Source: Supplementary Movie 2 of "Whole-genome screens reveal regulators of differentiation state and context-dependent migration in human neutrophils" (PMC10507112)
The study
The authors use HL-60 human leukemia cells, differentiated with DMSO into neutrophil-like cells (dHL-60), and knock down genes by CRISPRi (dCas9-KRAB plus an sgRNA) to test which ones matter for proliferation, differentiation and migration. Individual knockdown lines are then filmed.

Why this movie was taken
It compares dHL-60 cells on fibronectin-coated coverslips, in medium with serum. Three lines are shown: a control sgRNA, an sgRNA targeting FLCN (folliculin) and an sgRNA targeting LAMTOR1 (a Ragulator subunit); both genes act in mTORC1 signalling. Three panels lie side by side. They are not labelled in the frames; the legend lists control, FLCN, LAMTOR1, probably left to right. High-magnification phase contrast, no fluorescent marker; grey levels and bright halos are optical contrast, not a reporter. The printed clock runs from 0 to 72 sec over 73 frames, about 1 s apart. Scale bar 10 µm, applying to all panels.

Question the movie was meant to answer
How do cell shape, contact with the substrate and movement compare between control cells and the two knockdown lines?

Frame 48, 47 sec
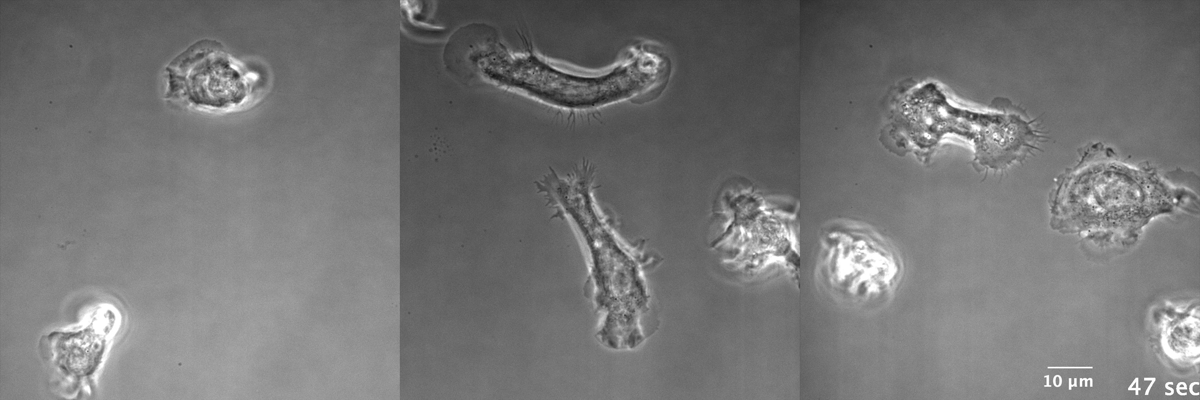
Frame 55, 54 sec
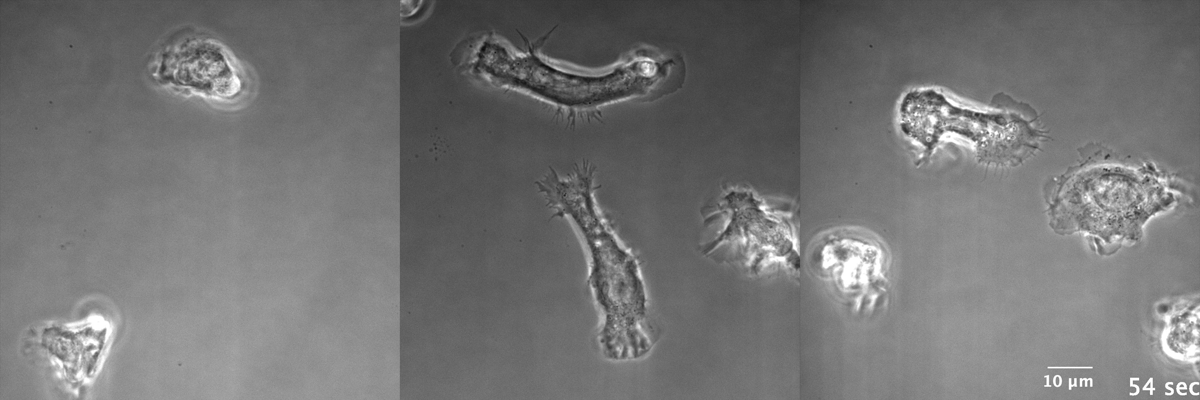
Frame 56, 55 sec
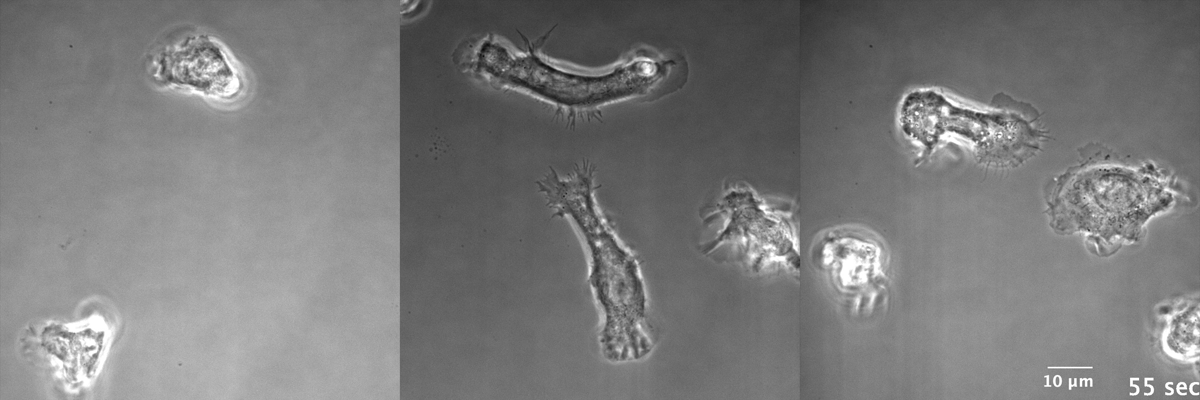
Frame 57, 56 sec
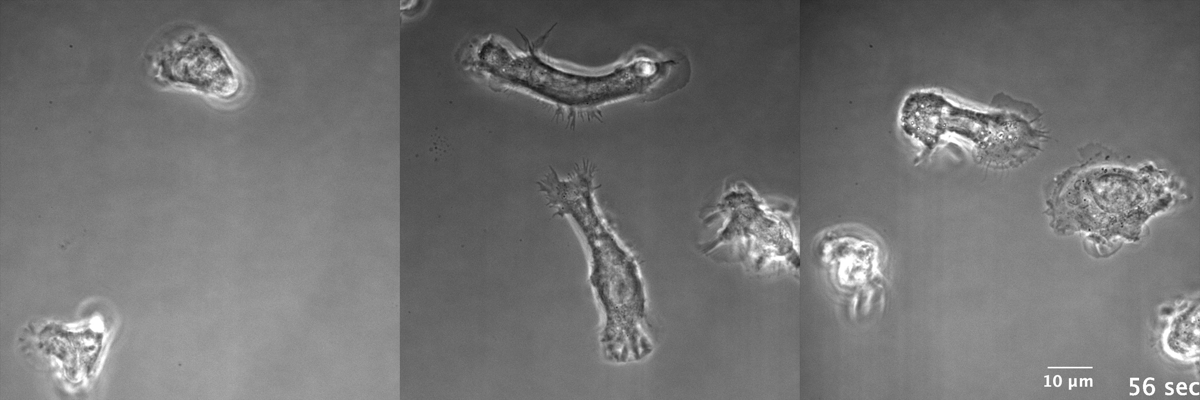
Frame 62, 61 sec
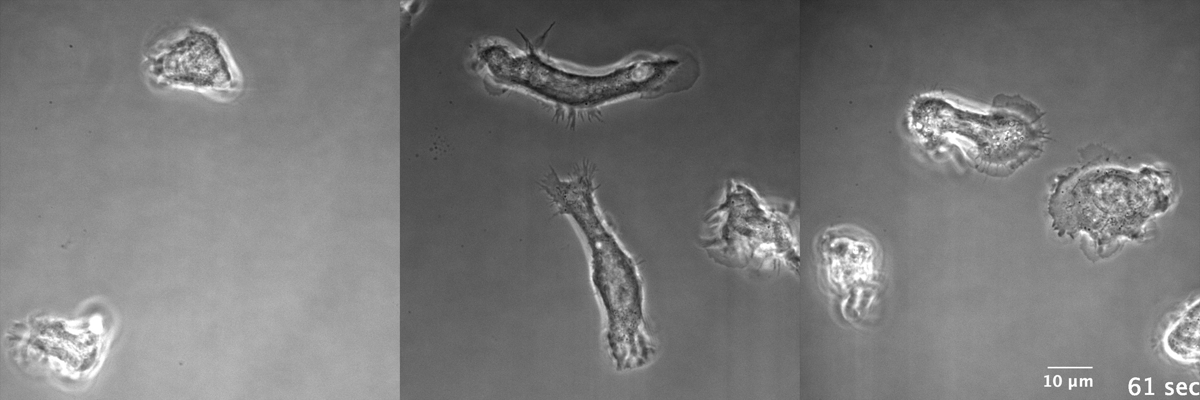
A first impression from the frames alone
New lamella spreads over the same territory as the cell's own retraction fibres. Frames: this end shows a comb of fine spikes at 32–47 s. A thin lamella appears beside and among them from about 49–54 s and then widens into a broad rim in the same zone. Established: in other cells, retraction fibres keep adhesive contacts and can guide re-spreading, for example after mitosis. Inference: undischarged rear adhesions might template the next front, so slow release could itself cause polarity reversal. This would link the two explanations that the notes treat separately.

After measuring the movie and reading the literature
A reversing cell re-covers its own tethers
In one filmed LAMTOR1-knockdown cell, one end pulls back leaving a comb of thin tethers and then spreads back over much of the same ground as the cell turns round, but the measurements do not show the tethers guiding the new edge.

First, the limits. Whether tethers cause or guide the new front needs adhesion and actin markers, fibre cutting and many reversals; none can be done here. The evidence is 1 cell making 1 turn, filmed in phase contrast.

What is seen: the right end of the stretched LAMTOR1-knockdown cell carries a lamella in frames 1-16 and withdraws in frames 16-36, leaving about twenty spikes. The edge recedes past spike ends that stay still, as expected for retraction fibres. From about frames 42-48 a lamella appears on the upper shoulder and widens; the lower flank follows at about 56-62. By frame 73, 83% of the regained 115 µm² is former ground. The observation is confirmed, starting a little earlier than stated.

What is not supported: that fibres template the front. Fibre density predicts neither restart (rho 0.13) nor gain (rho -0.19). The final edge is level at fibres and between them (0.08 px). Lower-flank speed is 0.27 µm/s on former ground and 0.24 beyond it. Against this, raw gain was larger at fibres in all four intervals and passed its null in two of four. I judge that a bias, because the starting edge was misread by 2.25 px at fibres. Onset within the comb is too unreliable to say that it lagged.

The simpler account is that the cell reversed: its centroid moved about 7 µm left and back, turning near frame 40, and its two parts changed in opposite senses (r=-0.97), largely the same fact. The left end also spread over a comb and later left one (2 of 2 ends). A reversing cell must cross tethers left by its old rear. But a lower-flank lamella persisted during retraction, so the end was not purely a rear, and the measured FLCN cell showed no seesaw (r=+0.53). The cause of the turn is untested.

The paper reports weak polarity and low persistence, not this event. Supplementary Fig. 5b prints these sequences in reverse order. The control cell's trailing knob favours the movie order; texture flow was mixed.

Nearest known work is respreading along retraction fibres after mitosis, then MDCK footprint memory and HL60 reversal. Lamtor1 loss impairs uropod retraction in 3D, but that paper found no 2D requirement. What remains is one example of a known kind.

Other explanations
1. Fibres template the new front, about 10%. For: 83% of regained area is former ground, and raw gain is larger at fibres (see rejected tests). Against: no density relation, no bulge at fibres at frames 64-72, similar speed beyond the footprint. All are weak tests in 1 cell.

2. Substrate footprint memory not limited to fibres, about 10%. For: the same overlap; published for MDCK cells. Against: about half of the lower-flank gain is on new ground. Reversal alone predicts overlap.

3. Spikes are filopodia grown outward, about 4%. Against: the edge recedes past stationary ends.

4. Contact with the broad neighbour triggers the turn, about 4%. The cells are close; no sustained contact was seen by eye, and the distance was not measured.

Separate uncertainty, playback order, about 10-15% that the movie order is wrong. Supplementary Fig. 5b prints the three sequences reversed (0 s matches movie frame 31, 30 s matches frame 1). For the movie order: the control cell trails its rear knob. Against: texture flow in the two late lamella windows came out outward (+0.046 and +0.089 µm/s mean), not inward, while three early windows were inward, one of them negligibly. In reversed order the front described here would be a retraction, though an edge would still advance over a comb in frames 36 to 16.

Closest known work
Nearest, PMC7614879 (opened): daughter cells respread along retraction fibres into the mother's footprint. Same: reoccupied footprint with fibres. Differs: mitotic MCF10A cells. What is left as new: only an example in a migrating neutrophil-like cell within about a minute, without the guiding role shown.

PMC8257581 (opened): MDCK footprints favour return and cause back-and-forth motion. Differs: epithelial cells, long time scale.

PMC4167701 (opened): lamellipodia cycle over filopodial adhesions; kymograph cycles were similar near filopodia. Differs: fibroblast filopodia.

PMC8184920 (opened): Lamtor1 at the uropod raises myosin II activity; Lamtor1-null dendritic cells elongate through impaired uropod retraction in 3D. It reports a requirement in 3D but not 2D and unchanged adhesion to fibronectin, so it does not directly explain this 2D cell.

PMC8595366 (opened): weakly polarised HL60 cells reverse more easily. Differs: optogenetic, in channels.

PMC4900667 (opened): membrane tension through mTORC2 limits secondary fronts in neutrophils.

PMC10150694 (abstract only): leading-edge competition in HL60.

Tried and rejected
Measurements against my reading:
- Fibre-minus-gap gain was positive in all four intervals: 1.75, 3.71, 1.96 and 2.85 px (sd 3.6-6.4, n=20). The circular-shift residual passed its null in three of them: 2.49 (limit 1.83, 48-64), 2.56 (limit 2.83, so inside, 56-64), 3.59 (limit 2.79, 56-73) and -0.30 (48-56): that is, two of four passed. I attribute this to a starting edge read 2.25 px too far in at fibres at frame 48; the residual shrinks to 0.08 px by frame 72. The bias is measured; that it explains all the gain is inference.
- Automatic onset was early in the comb; unreliable there.
- Late texture flow was outward; the synthetic check recovered the median (-0.054) but underestimated the mean (-0.035), so the test is inconclusive.
- FLCN upper cell: r=+0.53, no seesaw.

Other: binned onset correlations in a check were NaN. Movies 1 and 2 show similar control cells by eye but matched only at 0.45-0.64; their stamps imply about 0.5 s and 1 s per frame, so absolute speeds may be off twofold.

